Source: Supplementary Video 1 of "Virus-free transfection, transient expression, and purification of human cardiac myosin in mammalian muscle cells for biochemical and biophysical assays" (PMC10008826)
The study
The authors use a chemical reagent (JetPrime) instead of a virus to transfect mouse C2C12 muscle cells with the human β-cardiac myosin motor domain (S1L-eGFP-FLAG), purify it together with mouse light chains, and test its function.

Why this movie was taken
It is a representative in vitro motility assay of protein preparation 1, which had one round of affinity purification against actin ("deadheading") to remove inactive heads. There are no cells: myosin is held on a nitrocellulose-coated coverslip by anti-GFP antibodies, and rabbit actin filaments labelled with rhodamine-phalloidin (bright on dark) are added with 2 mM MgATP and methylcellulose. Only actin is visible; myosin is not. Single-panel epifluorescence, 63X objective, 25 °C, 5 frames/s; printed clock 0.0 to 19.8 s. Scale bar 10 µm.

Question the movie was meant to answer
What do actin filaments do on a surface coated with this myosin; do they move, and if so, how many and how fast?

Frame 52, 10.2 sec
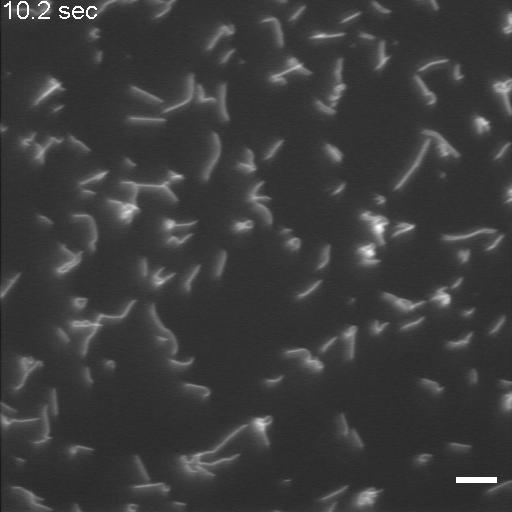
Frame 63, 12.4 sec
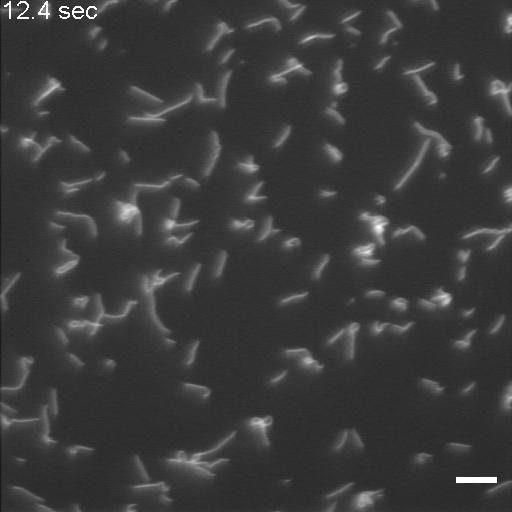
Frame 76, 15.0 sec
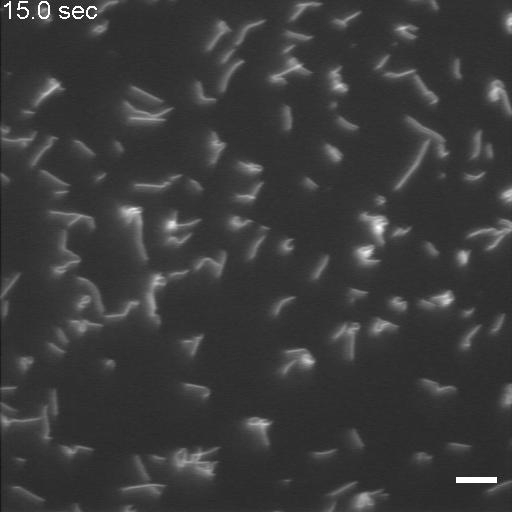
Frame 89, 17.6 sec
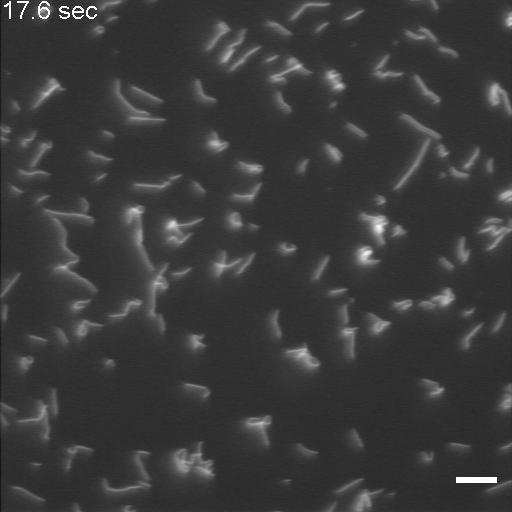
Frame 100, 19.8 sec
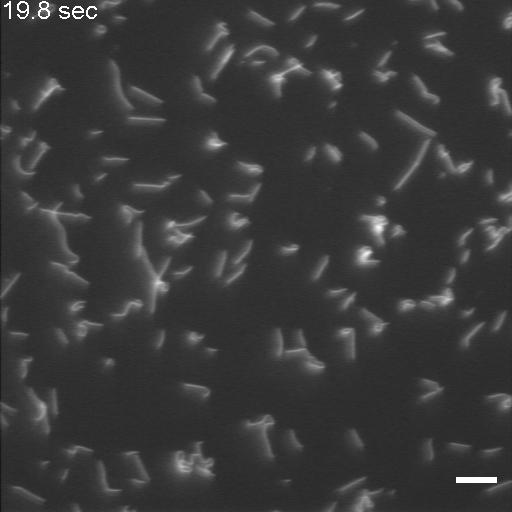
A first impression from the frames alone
Very short filaments may glide at about half the speed of long ones. Seen: a very short isolated filament moves steadily up and left, covering roughly 12 µm in about 11 s, or about 1.1 µm/s by eye. The short descending filament averages about 1.2 µm/s. Fronts of long free gliders cover 2 to 2.4 µm/s under the same ATP. Neither short filament touches a neighbour for most of its run. Established: for low-duty-ratio muscle myosins, speed falls when too few heads are under a filament to keep at least one always pushing. Inference: the bed may not be saturating for short filaments, so the pooled median near 1.5 µm/s could mix true unloaded speed with a length effect. That would matter when comparing preparations. Individual drag from non-releasing heads is an alternative, and only a few filaments were compared.

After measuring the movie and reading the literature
Shortest actin filaments glide modestly slower than others
In the second myosin preparation, actin filaments shorter than about 2 micrometres glided about a fifth more slowly than 2-6 micrometre ones, not at half speed, while the movie in question has too few such short filaments to test; the paper already plots speed against length and says speed levels off at about 3 micrometres.

The question is whether short actin filaments glide slowly because too few myosin heads lie beneath them.

The limits come first. Head density was never varied, so the cause cannot be tested. In the main movie only 1 of 49 clean movers is shorter than 2 µm; the 4 below 2.5 µm run at 0.93 of the speed of 2.5-6 µm filaments (interval 0.55-1.21, p 0.55). Looser filters even give a reversed trend.

The named filament is real and isolated: 2.3 µm long, 13.4 µm covered at about 1.16 µm/s over frames 40-100. But it runs mostly at 0.7-1.1 µm/s and later mostly at 1.3-1.9, with no visible length change, which a fixed head number does not predict. The other 'short' filament is 3.9 µm long. The long filament does move at about 2.1-2.3 µm/s (hand reading), but only 2 of 49 movers here reach 2 µm/s, filaments above 6 µm have the lowest median (0.95), and a 2.9 µm filament reaches 1.97. The two-fold contrast is mainly selection.

Prep 2 has more short filaments and shows a smaller effect. Medians are 1.35, 1.78, 1.88 and 2.01 µm/s for <1.5, 1.5-2, 2-2.5 and 2.5-3 µm, then flat. Below 2 µm the median is 0.79 of that at 2-6 µm (n 23 vs 119, p 0.017), and 19 of 23 are slower than nearby filaments (p 0.002). Yet 20 of 48 filaments of 2-3 µm reach 2 µm/s. The deficit shrinks to 0.90 (p 0.11) under the strictest filter, is not significant by brightness, in either half alone, or as an all-length correlation, and the cut was chosen after seeing the plot. Synthetic rods at 2 µm/s read 1.97-2.00 at every length, so tracking is not the source.

The best explanation is a modest head-number limit below about 2 µm (0.55), over wide scatter probably from drag and tethering. The slowing is seen in Prep 2; the cause is inferred, and one stuck head weighing more on a short filament could do the same.

The paper already covers this. Fig. 3E and F plot speed against length, and the text states saturation at about 3 µm. Points read from Fig. 3E give rho 0.52, p 0.003, 1.22 below 2 µm against 1.60 above; the authors do not quantify it. That short filaments slow when heads are few is expected in related papers, although that one found none. What remains is a small number, not a new phenomenon.

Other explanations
Individual drag from non-releasing heads or local density (0.6 as main reason for the target and descender being slow; not exclusive with the above). For: within-track speed changes, 60% motile on average in Prep 1 after one deadheading, slow filaments at all lengths, >6 µm slowest in Prep 1. Against: as sole cause it does not obviously give slower <2 µm filaments relative to close neighbours (19 of 23), though one bad head may weigh more on a short filament. Untested: heads are invisible.
Selection by eye of fast long fronts (0.7 as contributor): only 2 of 49 Prep 1 movers reach 2 µm/s.
Tracking or curved-path bias: rejected for rods and gentle curves, 1.97-2.00 recovered at every length. Strongly bent or tethered long filaments were not simulated, so the low median above 6 µm may be partly a centroid effect.
Filter choice: partly real; the Prep 2 deficit ranges from 0.72 to 0.90 across six filters at <2 µm and is significant in 5 of 6. The 2 µm cut was chosen after seeing the plot.
Drift and repeated frames: rejected; drift <0.4 px, no zero-difference frame pairs.
Brief detachment of short filaments: not seen for the target, not excludable at 5 frames/s.
Counting one filament twice: linked tracks merged (51 to 49; 164 to 158); residual splits possible.

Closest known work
PMC10008826 (source, opened): nearest; same preparations, movies and plot. Left over: a quantified slope below about 2 µm and more filaments (158 from one Prep 2 field).
PMC6494787 (passages opened): says reduced speed at short length is expected at low motor density (citing Uyeda 1990, Persson 2013), and plots speed against length; there short and long were similar. Differs in motor (HMM) and outcome.
PMC4995457 (passages): about 88 HMM needed for processive sliding, and cites Uyeda 1990 for the minimum length for maximum velocity. Differs in motor and method.
PMC8560993 (passages): speed against number of heads, saturating. Differs in conditions and question.
PMC5220080 (passages): human cardiac myosin; fewer attaching heads make attachment rate-limiting. No length plot seen in those passages.
Uyeda 1990 was not opened; known through these papers.

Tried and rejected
First segmentation inflated lengths by blur; its correlations were null (main rho 0.05, p 0.68; Prep 2 rho 0.12, p 0.11, at net speed >0.5). Replaced by intensity-moment length (correlates 0.86-0.89 with integrated intensity), checked on synthetic rods with an assumed blur and noise. Without the axial and steadiness filters, brightness correlates negatively with speed in both movies (-0.41, p 5e-5; -0.20, p 0.0015); with them -0.50 in Prep 1 and -0.10 (p 0.18) in Prep 2. Six filter settings, local matching, halves of the movie and fluctuation against length run in a check. Correlation of relative fluctuation with length is not significant in Prep 1 (rho -0.13, p 0.36). PMC6445948 and PMC12597268 had no passage on length for the words tried. A 2015 β-cardiac paper cited in the supplement was searched for and not returned.

